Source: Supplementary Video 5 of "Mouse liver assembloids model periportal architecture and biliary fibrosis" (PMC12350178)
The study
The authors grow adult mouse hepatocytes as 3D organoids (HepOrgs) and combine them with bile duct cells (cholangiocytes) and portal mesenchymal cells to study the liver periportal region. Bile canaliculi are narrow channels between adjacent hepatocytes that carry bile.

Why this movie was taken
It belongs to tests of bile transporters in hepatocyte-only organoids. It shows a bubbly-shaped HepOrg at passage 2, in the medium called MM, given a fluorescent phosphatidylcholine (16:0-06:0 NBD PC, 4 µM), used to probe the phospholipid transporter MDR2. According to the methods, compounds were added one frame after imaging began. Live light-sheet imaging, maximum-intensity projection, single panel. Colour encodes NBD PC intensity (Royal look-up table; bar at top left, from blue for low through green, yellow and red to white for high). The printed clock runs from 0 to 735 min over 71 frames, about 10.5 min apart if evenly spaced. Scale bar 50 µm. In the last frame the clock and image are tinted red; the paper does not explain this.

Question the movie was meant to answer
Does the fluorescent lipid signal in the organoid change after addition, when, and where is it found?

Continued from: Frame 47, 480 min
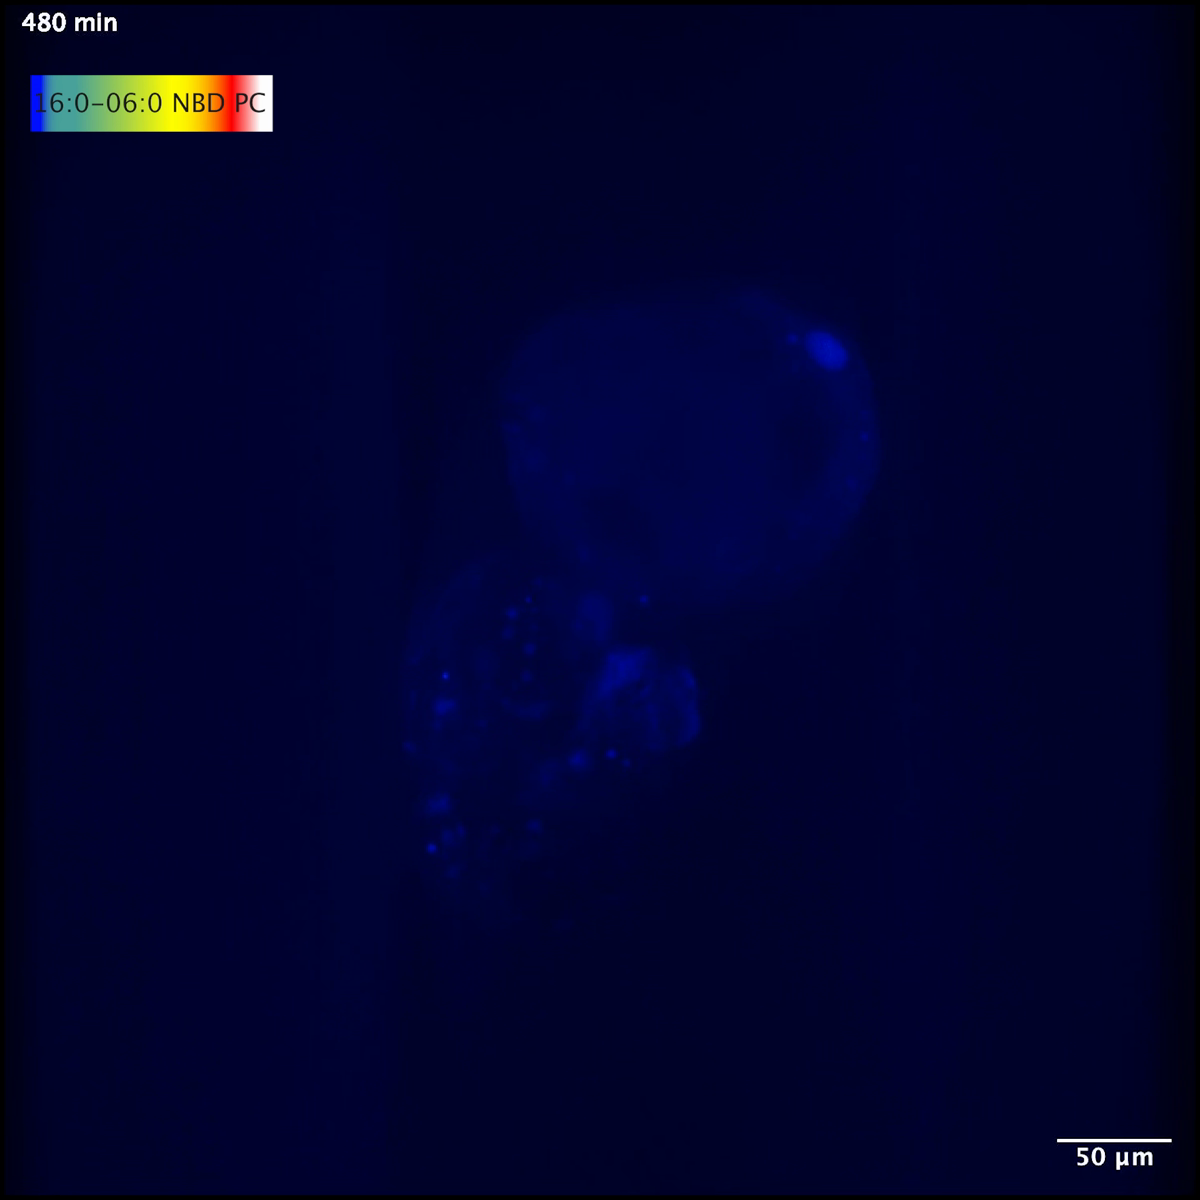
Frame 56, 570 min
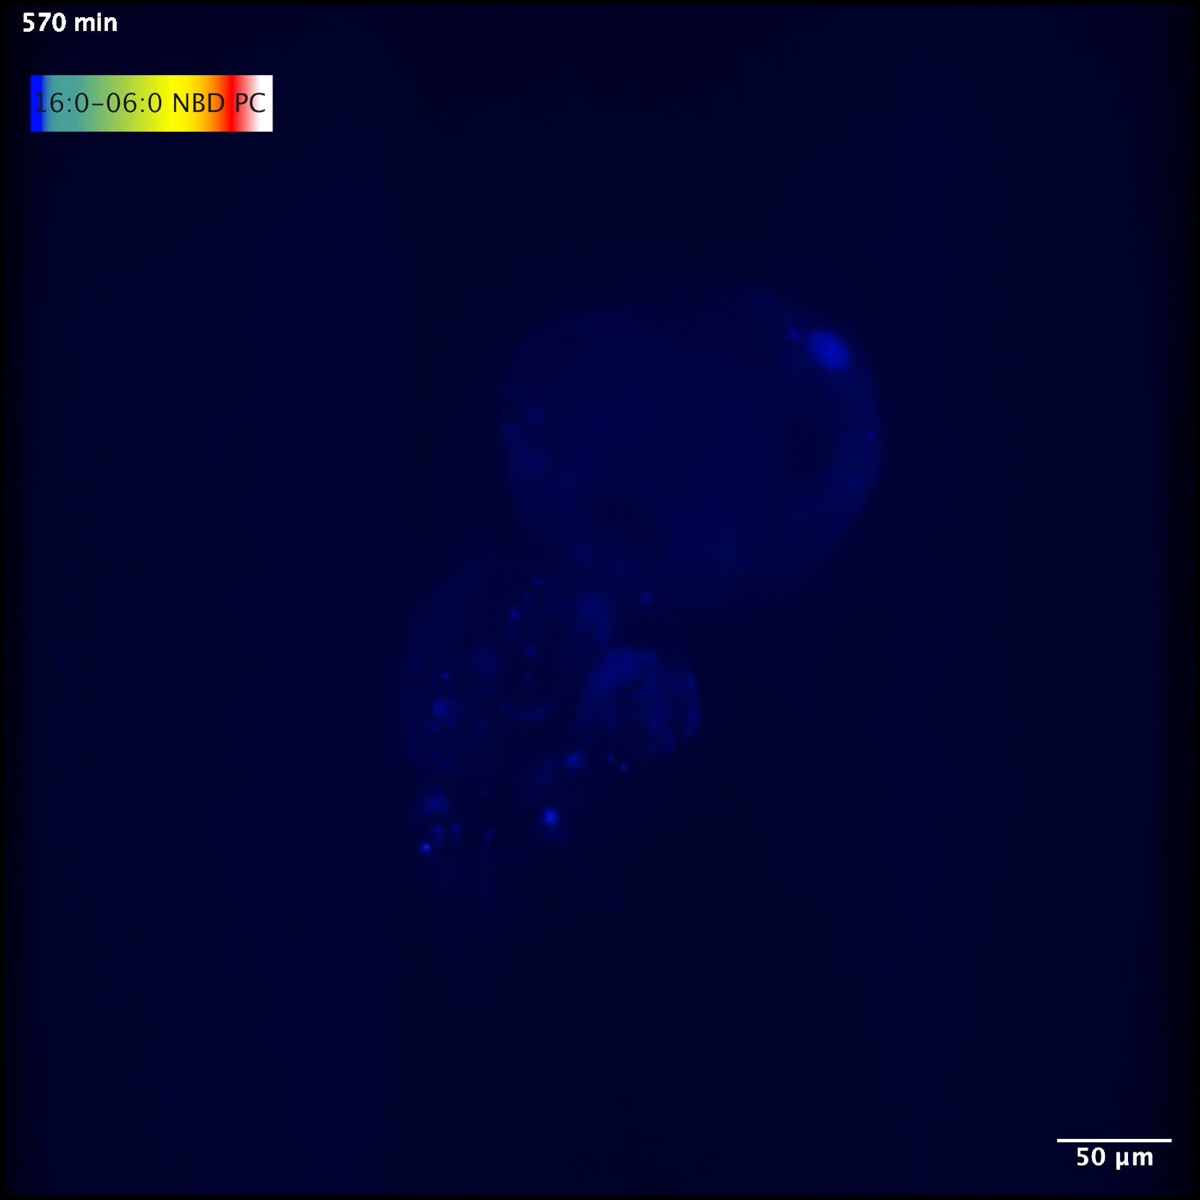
The lumpy lobe's hepatocytes stay near their residual low, apart from one punctum near the lower edge that gains signal. It stands out by about 495 min close to a fainter spot seen at 480 min, brightens over the next frame or two and then persists, shifting only a few micrometres. Its neighbours do not brighten with it, so a change in detection or renewed uptake across the lobe is unlikely. It is probably a lysosome or late endosome in which vesicles have merged and pooled leftover probe or lipofuscin, though movement into a clearer light path could look similar.

The bulge's inner band continues to fade into a diffuse patch, while a sharp punctum near the outer edge, which had been persistent, also weakens. I was therefore too general in treating the puncta as a stable pool: they turn over individually. The smooth lobe is nearly unchanged, with its edge patch still bright. No large dark space fills, so there is still no evidence of MDR2 export into one.

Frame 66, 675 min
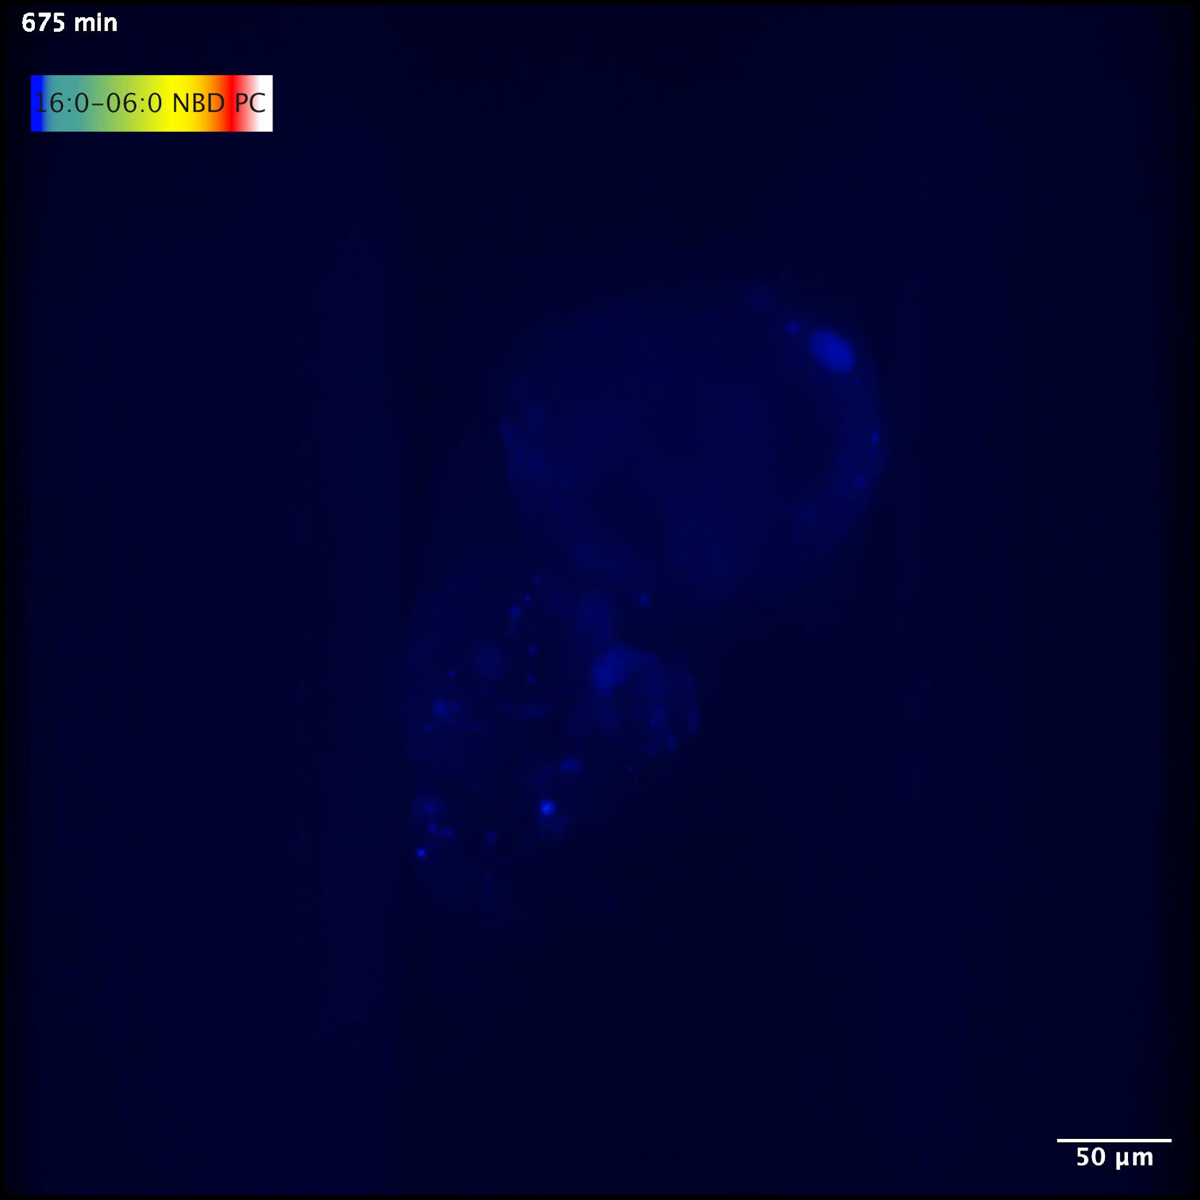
The lumpy lobe's hepatocytes remain at a low residual level, but the bulge is no longer simply fading. Between about 600 and 630 min, its soft inner band draws together into a compact patch on the side facing the smooth lobe, roughly 15 to 20 µm across, which then persists while the bulge's outer rim stays faint. A dimmer rounded patch also becomes clearer in the upper part of the lobe. Both are about cell-sized, so they could be single hepatocytes with stronger autofluorescence, perhaps stressed or rounding up, or small spaces collecting residual lipid; reshaping could also stack more tissue along the projected depth. For the compact patch, autofluorescence is favoured, since a band lay there before probe was added.

The bright lower punctum persists and shifts about 4 µm, as a vesicle carried by a slowly moving cell might. The pair of puncta below the bulge fades, supporting individual turnover.

The smooth lobe is slowly changing shape. Its outer wall, with the edge patch and a rim punctum, moves outward by about 2 µm in this interval and now lies about 5 µm further out than at 375 min, while the punctum where the lobes meet hardly moves. The lobe is therefore widening, either swelling or flattening; projection cannot tell which. The large dark spaces remain unfilled, so late MDR2 export into them is still not seen.

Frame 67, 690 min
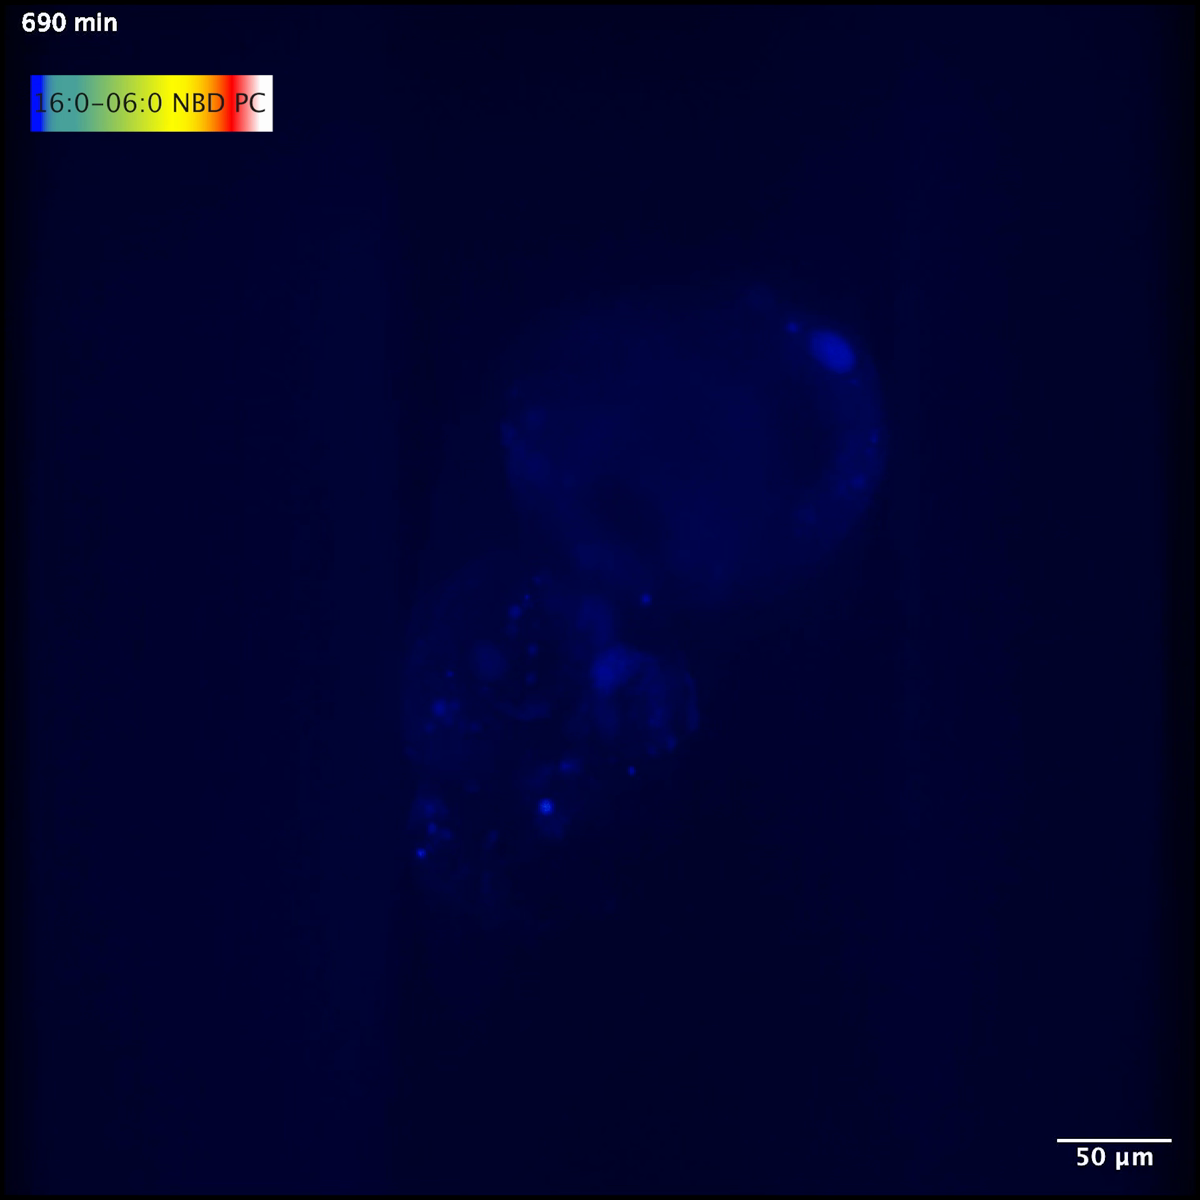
The organoid's hepatocytes show no clear change over these 15 min, so the low residual state holds about 10 h after the cells began losing NBD PC. In the lumpy lobe, the compact patch in the bulge and the dimmer rounded patch in the upper part keep their size, place and brightness. Their persistence argues against a passing fluctuation, but does not tell whether they are autofluorescent cells or small lipid-holding spaces.

The bright lower punctum stays put. Two small puncta, one where the lobes meet and one just below the bulge, look slightly sharper, which is probably vesicles shifting within the imaged depth rather than new uptake, since their neighbours do not brighten.

The smooth lobe and its edge patch are unchanged, and the large dark spaces remain unfilled, so there is still no evidence of MDR2 export into them.

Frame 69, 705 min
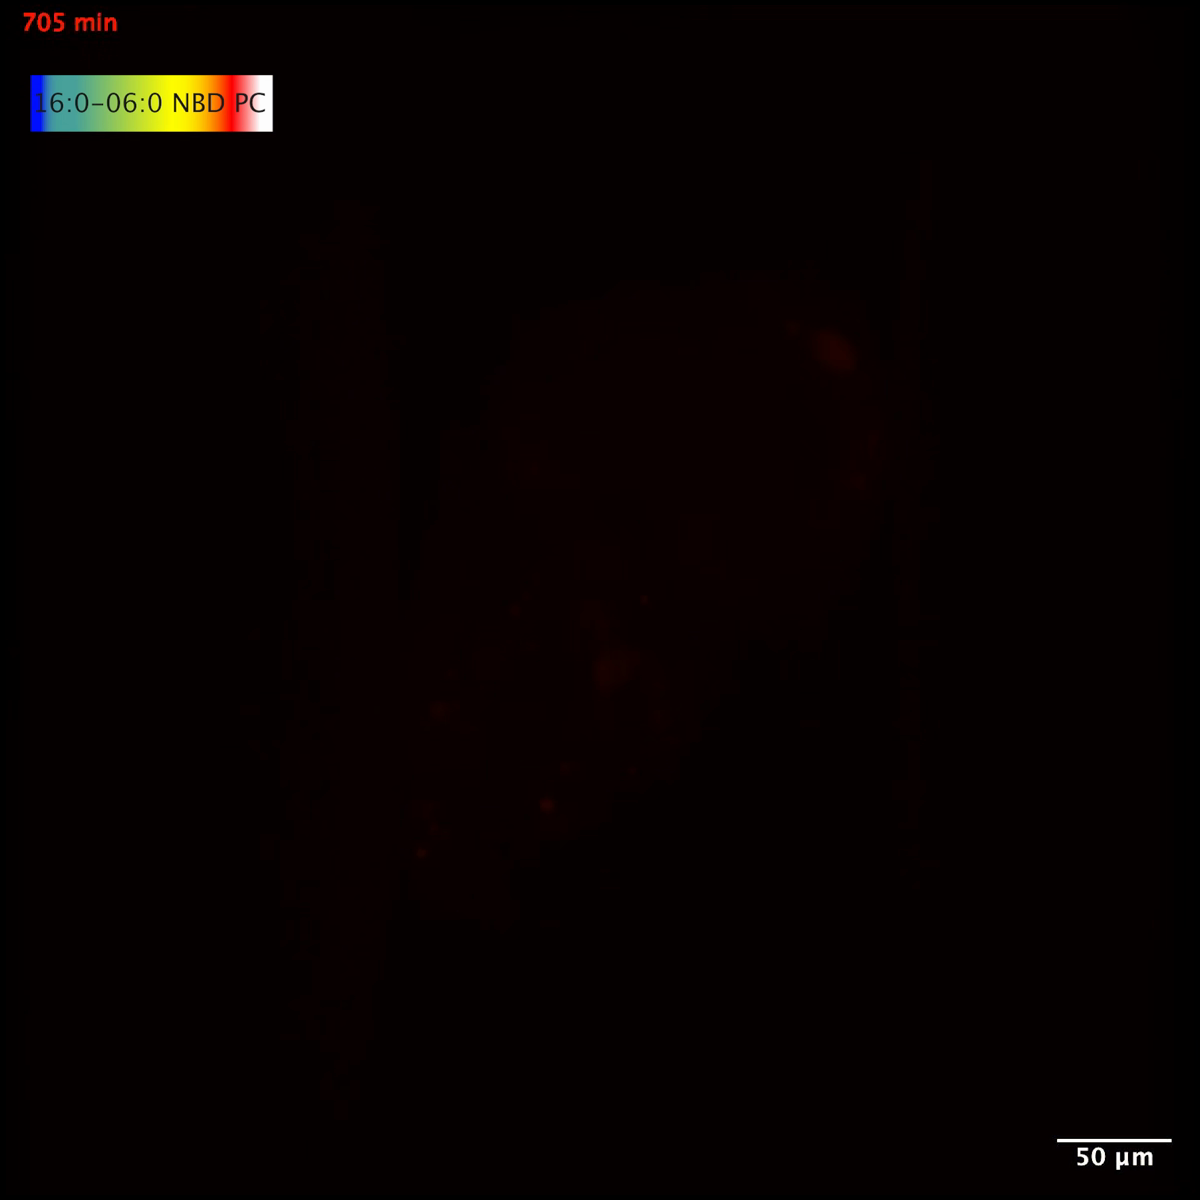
The organoid shows no biological change that can be trusted here. Its whole signal drops in a single step, and the printed clock changes tint along with the image, so this is a change in how the movie is rendered and not a sudden loss of NBD PC or cell death. Brightness can no longer be compared with earlier frames.

Position still can be. The smooth lobe's edge patch, the compact patch in the bulge, the bright lower punctum, the small punctum where the lobes meet and the cluster near the lower outer edge all remain in place and still stand out from their surroundings. The hepatocytes have therefore kept their arrangement, with no visible collapse or large movement, and the residual pools, whether autofluorescence or retained probe, have not relocated.

The finer bands and dark spaces are now too poorly resolved to judge filling, so this frame adds nothing for or against MDR2 export.

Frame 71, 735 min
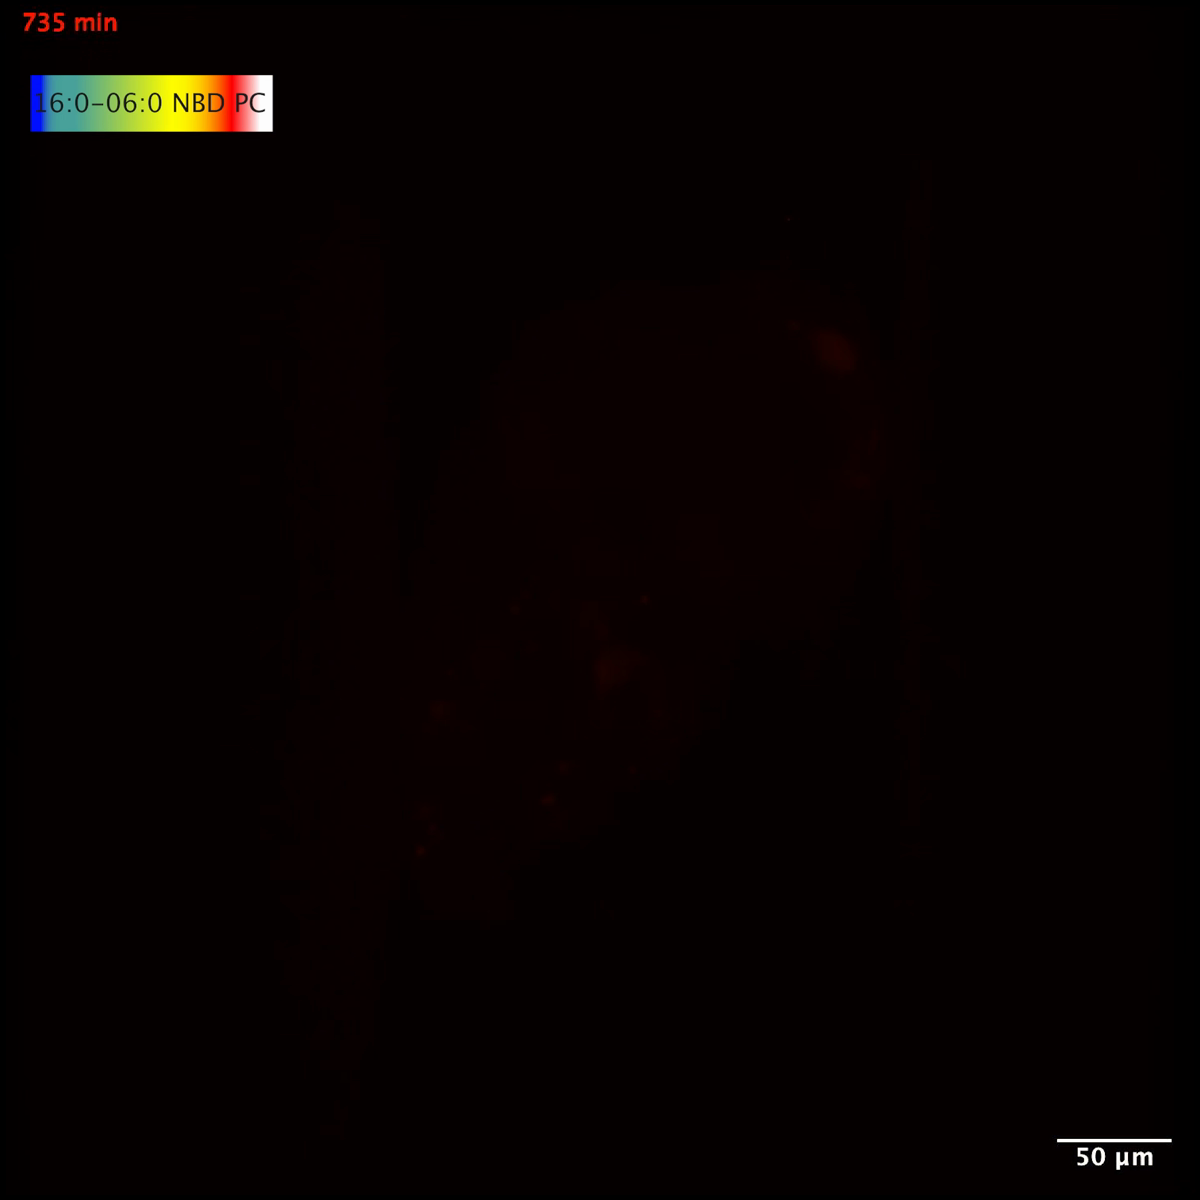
The hepatocytes hold their arrangement and their residual pools to the end of the movie. The smooth lobe's edge patch, the compact patch in the bulge and the scattered puncta keep their places. The bright lower punctum moves only about 2 µm, as a vesicle in a slowly shifting cell might, and its slight dimming is too small to trust in this altered rendering, as is any fill of the dark spaces.

Over the whole movie, NBD PC signal in the organoid rises by about 30 min, mostly in the lumpy lobe and much more weakly along the smooth lobe's rim. It peaks in the bulge near 75 to 90 min, as the haze in the medium levels off, and is largely lost by 375 min although that haze holds. What remains is puncta and small patches that may be autofluorescence or trapped probe; some lie where signal was already present before addition. Hepatocytes therefore took up or bound the lipid transiently. The thin lines that held it longest could include canaliculi, but no large lumen visibly filled. Separating MDR2 export from cleavage, other efflux and bleaching would need a canalicular marker and an MDR2-deficient or inhibited control.

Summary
Hepatocytes take phosphatidylcholine into their membranes, and in liver MDR2 passes it across the canalicular membrane into bile. At 0 min this organoid shows only weak signal, probably autofluorescence. By 30 min the lumpy lobe has bound or taken up NBD PC, and by 45 min the signal lies in its bulge, outer sheet, central streak and edge spots. The smooth lobe takes up much less, mostly along its rim, and follows the same rise and fall. Loading climbs together with a faint haze in the medium and peaks around 75 to 90 min, as the haze levels off. Most of the gain is then gone by 285 min and the decline flattens near 375 min, although the haze hardly changes. Puncta and soft patches remain, and the tint change from about 705 min prevents late brightness comparisons.

Several residual features, including the smooth lobe's edge patch, the bulge's inner band and a cluster near the lumpy lobe's outer edge, occupy places that were already bright at 0 min. They were overlain by probe signal at the peak and show through again as it fades, so they are probably autofluorescence. The organoid keeps its position to within a few micrometres through the rise and fall, so displacement in the image plane does not explain the change.

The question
The movie answers partly. Signal clearly changes after addition: from near baseline at 15 min to strong by 30 to 45 min, highest at about 75 to 90 min, then mostly lost by 285 to 375 min. It is concentrated in the lumpy lobe, as the 45 min frame shows best, and is later limited to thin lines (285 min) and puncta (570 min). Whether it occupies membranes, vesicles or canaliculi is not resolved. The lines and central streak could be canaliculi. The large dark spaces brighten and dim only with the tissue around them and show no late gain, so no large lumen visibly fills. MDR2 transport is neither shown nor excluded.

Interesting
1. The lobes load very differently in shared medium (45 min). The smooth lobe resembles the paper's ball-shaped organoid (Supplementary Video 2), which stays faint with 5-CFDA, and in human stem-cell cultures sphere-like hepatocyte organoids lack the functional canalicular network that grape-like ones build (PMC13039810). Its cells may be less polarised, less permeable or less healthy. The difference is clear, its cause uncertain. Test with viability dye, canalicular and tight-junction markers, and imaging from several angles.

2. The cells lose signal while the medium haze stays level from 75 to 690 min. C6-NBD PC re-equilibrates between membranes within minutes (liposomes, PMC5460167), so a surface pool should follow the intact probe outside. Simple washout or falling supply is therefore unlikely if the haze is intact probe; cleavage, with the haze becoming released NBD, active efflux and bleaching of trapped pools remain. In the paper's movies of other bubbly organoids, CLF signal in short lines and spots keeps building to 580 min and CMFDA spots still come and go near 700 min, unlike this single wave, though dyes and settings differ. Confidence in the mismatch is good, in its cause low. Test by lipid extraction of cells and medium, phospholipase inhibition, and a control imaged only at the start and end.

3. The smooth lobe slowly widens: between about 375 and 675 min its outer wall and edge patch move outward by roughly 5 µm while the junction with the lumpy lobe stays put. It could be swelling by fluid entry or flattening as it settles. Confidence in the movement is good, in swelling low, because projection hides depth. Test with a membrane label and volume measurement.

